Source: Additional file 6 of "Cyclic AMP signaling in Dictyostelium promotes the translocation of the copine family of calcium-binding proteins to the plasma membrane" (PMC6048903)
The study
The authors express GFP-tagged copines, proteins with two C2 domains and an A domain, in the amoeba Dictyostelium discoideum, and study where they are in the cell and which membranes and lipids they bind.

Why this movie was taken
It is one of a series filming each tagged copine, and GFP alone as control, during stimulation with cAMP, which briefly raises calcium inside the cell. Here wild-type strain NC4A2 cells express copine C with GFP at its N-terminus (GFP-CpnC, green). Cells were starved for 1 h, pulsed with 50 nM cAMP every 6 min for 5 h, plated in buffer with 2 mM caffeine (stops their own cAMP production) and 2 mM calcium chloride, then stimulated globally with 5 µM cAMP solution. Live laser scanning confocal, 60× oil objective, single panel. Frames are 3 s apart (22 frames, about 1 min), played at 2 frames per second. No clock or scale bar is visible in the frames seen; whether the first frame precedes cAMP addition is not stated.

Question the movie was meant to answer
Does the distribution of GFP-CpnC within the cell change after cAMP stimulation, and if so where, when and for how long?

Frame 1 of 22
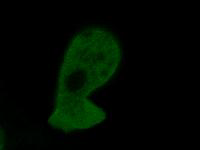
The cell is a Dictyostelium amoeba that starvation and cAMP pulses should have made competent to aggregate, with cAMP receptors on its surface. In such cells, other work shows that cAMP binding activates G proteins, remodels actin and within seconds lets calcium rise briefly in the cytosol. C2 domains often bind acidic phospholipids when calcium is present, so a copine could act as a calcium-triggered shuttle: soluble at rest, on a membrane while calcium is high, then released. Caffeine suppresses the cell's own cAMP signalling, so the added dose should set the timing, and the question is whether GFP-CpnC moves, to which membrane, and for how long.

For now GFP-CpnC looks mostly cytosolic. It fills the cell body and the broad, fan-shaped protrusion, probably a pseudopod, with no continuous rim of enrichment at the plasma membrane. The protrusion is slightly brighter, which probably reflects cytoplasm with few organelles rather than recruitment. GFP-CpnC is excluded from one large round compartment, either the nucleus or a big vacuole, and from smaller vesicles in the rounded cell body; none has a distinct bright border. This is consistent with an unstimulated cell, but also with one whose response has not begun.

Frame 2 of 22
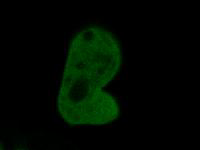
The amoeba is reshaping its protrusion while GFP-CpnC stays in the cytosol. The fan loses its pointed corners: one side withdraws, the leading margin pulls back slightly, and the other side swells into a rounded lobe beside the cleft, which becomes shallower. The opposite end of the cell barely moves, so this is not drift. Probably actin is being dismantled on one side while new assembly or pressure-driven cytoplasm fills the other. The change is large for one nominal 3 s step, so the true gap may be longer, for example if cAMP was added between these frames. The large GFP-CpnC-excluding compartment shifts toward the lobe, as expected if cytoplasm is flowing that way.

In other work, sudden uniform cAMP makes such cells withdraw their protrusions and round up within tens of seconds. This could be an early sign of that, but ordinary pseudopod turnover looks the same. A vacuole near the opposite end is now more distinct, either filling or moving into the optical section. Neither it nor the plasma membrane gains a clear GFP-CpnC rim, so there is no recruitment yet.

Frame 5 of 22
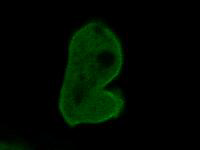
GFP-CpnC is now moving from the cytosol to the plasma membrane. At 9 s after the first frame a faint, partial line already edges the flank beside the cleft and the side of the fan opposite the lobe; one 3 s step later it follows much of the cell outline, strongest along both sides of the cleft and the outer margin of the lobe, while the cytosol dims by nearly a tenth. Such speed and breadth fit soluble protein being captured by membrane, probably as cAMP-triggered calcium lets the C2 domains bind acidic lipids on the inner leaflet. Calcium itself is not imaged here.

The large internal compartments stay without a bright border, so recruitment favours the plasma membrane. One compartment fades while another appears in the cell body, through vacuole filling or emptying, or movement through the optical section. A focus shift could sharpen the edge, but would not readily explain a rim brighter than the adjacent cytosol.

The lobe and the opposite end both extend slightly, which weakens my earlier suggestion of cAMP-induced rounding.

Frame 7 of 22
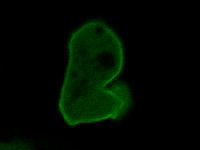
Recruitment of GFP-CpnC is still building: over these 6 s the plasma membrane rim brightens and becomes nearly continuous, including the long side opposite the cleft, while the cytosol dims. This reciprocal change supports transfer from the soluble pool and is not explained by bleaching or sharper focus alone. The nearly whole-cell rim fits global stimulation, with calcium probably still high enough to hold C2 domains on inner-leaflet lipids. No release is visible yet, 18 s after the first frame. The large compartment and the small vacuole at the end beyond it still lack bright borders.

The arm across the cleft from the large compartment pushes out a smooth, rounded bulge, growing at each step. GFP-CpnC fills it diffusely, while a bright line remains at the former edge. The bulge may be a pseudopod above or below the focal plane, or a bleb leaving its old cortex behind; its missing rim therefore cannot be read as absence of recruitment.

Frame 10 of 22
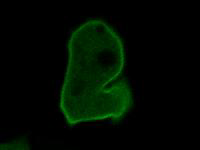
GFP-CpnC stays on the plasma membrane, with no sign of release by 27 s after the first frame, at least 15 s after the rim first appeared. The rim now encloses nearly the whole cell body, and the cytosol is slightly dimmer, so capture still matches or exceeds release. Calcium probably remains high enough to hold the C2 domains on acidic lipids, although slow unbinding could outlast the calcium rise. The large compartment and the vacuole at the far end still lack bright borders.

The bulge is joining the arm in the optical section: the line of GFP-CpnC across its base breaks up within 3–6 s, leaving a short curve at the cleft, while its outer margin brightens into a broad band. This favours a pseudopod spreading into the focal plane over a bleb, since a membrane-bound marker should follow a detaching bleb membrane rather than stay at the old cortex. The blurred band suggests a sloping membrane that has also recruited GFP-CpnC.

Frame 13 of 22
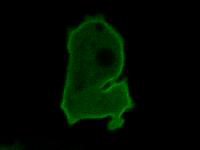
GFP-CpnC recruitment reaches its peak and then begins to reverse. The rim strengthens further to about 30–33 s after the first frame, when its edge stands at roughly twice the brightness of the cytosol, which is then at its dimmest. In the last step, to 36 s, the rim weakens, earliest along the long side opposite the cleft, and the cytosol brightens slightly. This reverses the earlier exchange, as expected if calcium is falling and C2 domains are letting go of lipid; in other work, calcium peaks about 12 s after cAMP and returns toward baseline within 50 s (PMC13696953). One small step alone could also come from thicker cytoplasm or a tilted membrane.

The cell is also protruding at several sites. A knob beside the arm grows at each step into a lobe on a narrow neck, and the line of GFP-CpnC across its base opens. Small projections appear at the far end and along the flank. In other work, uniform cAMP triggers a second burst of actin assembly at about 20–25 s, linked to pseudopod extension (PMC3795335), a plausible cause although the moment of cAMP addition is not known here. The earlier bulge now has a sharp, rimmed edge, supporting a pseudopod, and the arm nearly meets the cell body, narrowing the cleft's mouth.

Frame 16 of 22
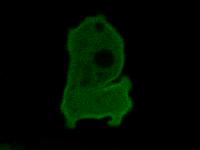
GFP-CpnC is continuing to leave the plasma membrane, which strengthens the earlier reading of release. By 45 s after the first frame, about 36 s after the first faint rim, the line has thinned and faded step by step along the cleft, the far end and the side beside the large compartment, while the cytosol brightens by more than a sixth. Bleaching alone would dim both pools. The rim lost half its strength within about 8–10 s of its peak, so release is not clearly slower than recruitment, as expected if both follow the rise and fall of one signal such as calcium. Release is incomplete: the margin between the two foot-like projections keeps a band. The large compartment and far-end vacuole become more distinct but gain no rim, so released protein is not visibly moving to them.

The cell keeps protruding: the arm sends a rounded lobe past the cleft's mouth, the opposite corner lengthens into a foot, and the far-end projections fill with GFP-CpnC, mostly diffusely. The cleft narrows as its two membranes come together, probably by arm spreading rather than fusion.

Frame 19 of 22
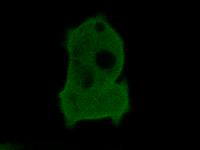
GFP-CpnC is now mostly back in the cytosol, 54 s after the first frame and about 45 s after the first faint rim. The band between the two feet has thinned to a faint line, and weak traces remain beside the large compartment, while the cytosol looks even and slightly brighter. The response is therefore transient: the rim built up over about 20 s and has lost most of its strength in about the same time since its peak. Falling calcium is the likely cause, though not measured. A compartment in the mid-body becomes more distinct without a bright border, so there is still no sign of transfer to internal membranes.

The two membrane lines deep in the cleft vanish within about 3 s, leaving only a notch at its mouth with even cytosol across the former gap. The cleft has probably filled from its base as cytoplasm spread through the optical section; fusion cannot be excluded. The cell is also withdrawing: the lobe at the cleft's mouth shrinks, the outer margin smooths and the foot nearest it shortens, suggesting that the protrusive burst is ending.

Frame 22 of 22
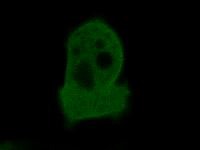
GFP-CpnC is completing its return to the cytosol. By 63 s after the first frame, the rim beside the large compartment and the band between the feet have faded to traces, and the edge stands out no more than it did at the start, so full release takes about 30 s from the peak. The cytosol does not dim as the rim goes; it is even slightly brighter, which supports real release rather than bleaching. The margins of the arm and feet blur, so part of their lost contrast may come from membrane leaving the focal plane. GFP-CpnC therefore visits the plasma membrane transiently, probably following calcium. The exact delay after cAMP remains unknown.

The far-end vacuole fades within 3 s and is gone from the cell edge 3 s later, when another is seen beside the large compartment. Contractile vacuole discharge is plausible, as is movement through the optical section. The mid-body compartment enlarges and the large one shrinks; none gains a GFP-CpnC rim.

The cell withdraws its far-end projections and the foot nearest the cleft, rounding that end as the protrusive burst subsides.

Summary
GFP-CpnC behaves as a soluble protein that visits the plasma membrane reversibly. For the first 6 s it fills the cytosol without a clear rim. A faint, partial line appears at 9 s and follows much of the cell edge by 12 s. The rim is nearly continuous by 18 s and peaks at 30–33 s, when the cytosol has dimmed by about a quarter although the mean signal of the cell section falls by less than a tenth, so protein is moving between two pools. The rim weakens from 36 s, has lost half its strength by about 41 s, and leaves only traces at 54–63 s as the cytosol recovers. Buildup and loss each take about 20 s for most of the change.

The likely mechanism is that cAMP receptors trigger a calcium rise, C2 domains bind acidic lipids on the inner leaflet, and falling calcium lets them go. In other work, calcium peaks about 12 s after cAMP and returns toward baseline within 50 s (PMC13696953). Neither calcium nor lipids are imaged here. Meanwhile the cell spreads an arm across its cleft, puts out small projections from about 30 to 45 s, then withdraws many of them by 63 s, probably through changing actin assembly.

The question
Yes: GFP-CpnC moves from the cytosol to the plasma membrane around most of the cell, and then returns. Frame 1 shows the cytosolic state, frame 4 the first faint rim, frame 5 a clearer one, frames 11–12 the peak, frame 16 partial loss and frame 22 near-complete return. The rim is visible for roughly 45 s and stays above half strength for about 26 s. No internal compartment gains a clear rim.

The movie answers where and for how long clearly for this cell, but when only partly. Captions of companion movies say frames were taken every 3 s after stimulation, which would put onset near 9–12 s. However, the cell changes far more between the first two frames than in any later step, so that gap may be longer or frame 1 may precede the cAMP. In the companion GFP-alone cell no rim forms over 48 s, so the rim needs more than GFP and stimulation; a companion cell with GFP at the other end of CpnC shows only a weak rim. One cell cannot show that the response is typical or caused by calcium. A related copine, CpnA, can visit the membrane for 1–10 s in starved cells without added cAMP (PMC1327671), so a spontaneous event is not fully excluded, although this visit is longer and caffeine should suppress the cell's own signalling.

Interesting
1. GFP-CpnC leaves the membrane unevenly. At 45–48 s the margin between the two foot-like projections keeps about half of its peak gain, while the far end and the flank beside the large compartment keep about a quarter and the opposite flank almost none; it fades to a trace by 63 s. Local lipid, cortical binding or lingering calcium could hold it; a steep or folded membrane could mimic this. Moderately sure of the pattern, unsure of the cause. Test with a membrane dye, a lipid sensor and z-stacks.

2. The cell spreads as the rim builds and shrinks after it fades. Its section grows by about a quarter, reaching its largest extent at about 33–42 s, just as the rim peaks and starts to fall; new projections fill mostly diffusely. Membrane visit and actin-driven spreading may share upstream timing, or be independent, and a focus shift could contribute. Fairly sure of the overlap, not of a link. Test with LimE-RFP and a calcium sensor in the same cells, and in *cpnC*-null cells.

3. A vacuole at the cell edge fades and disappears between 54 and 60 s, as another appears beside the large compartment. This could be contractile vacuole discharge without visible CpnC, or movement through focus; in other work, single contractile vacuoles in cells placed in water last about 30 s or more (PMC7262877). Low confidence. Test with a contractile vacuole marker such as dajumin and fast z-stacks.

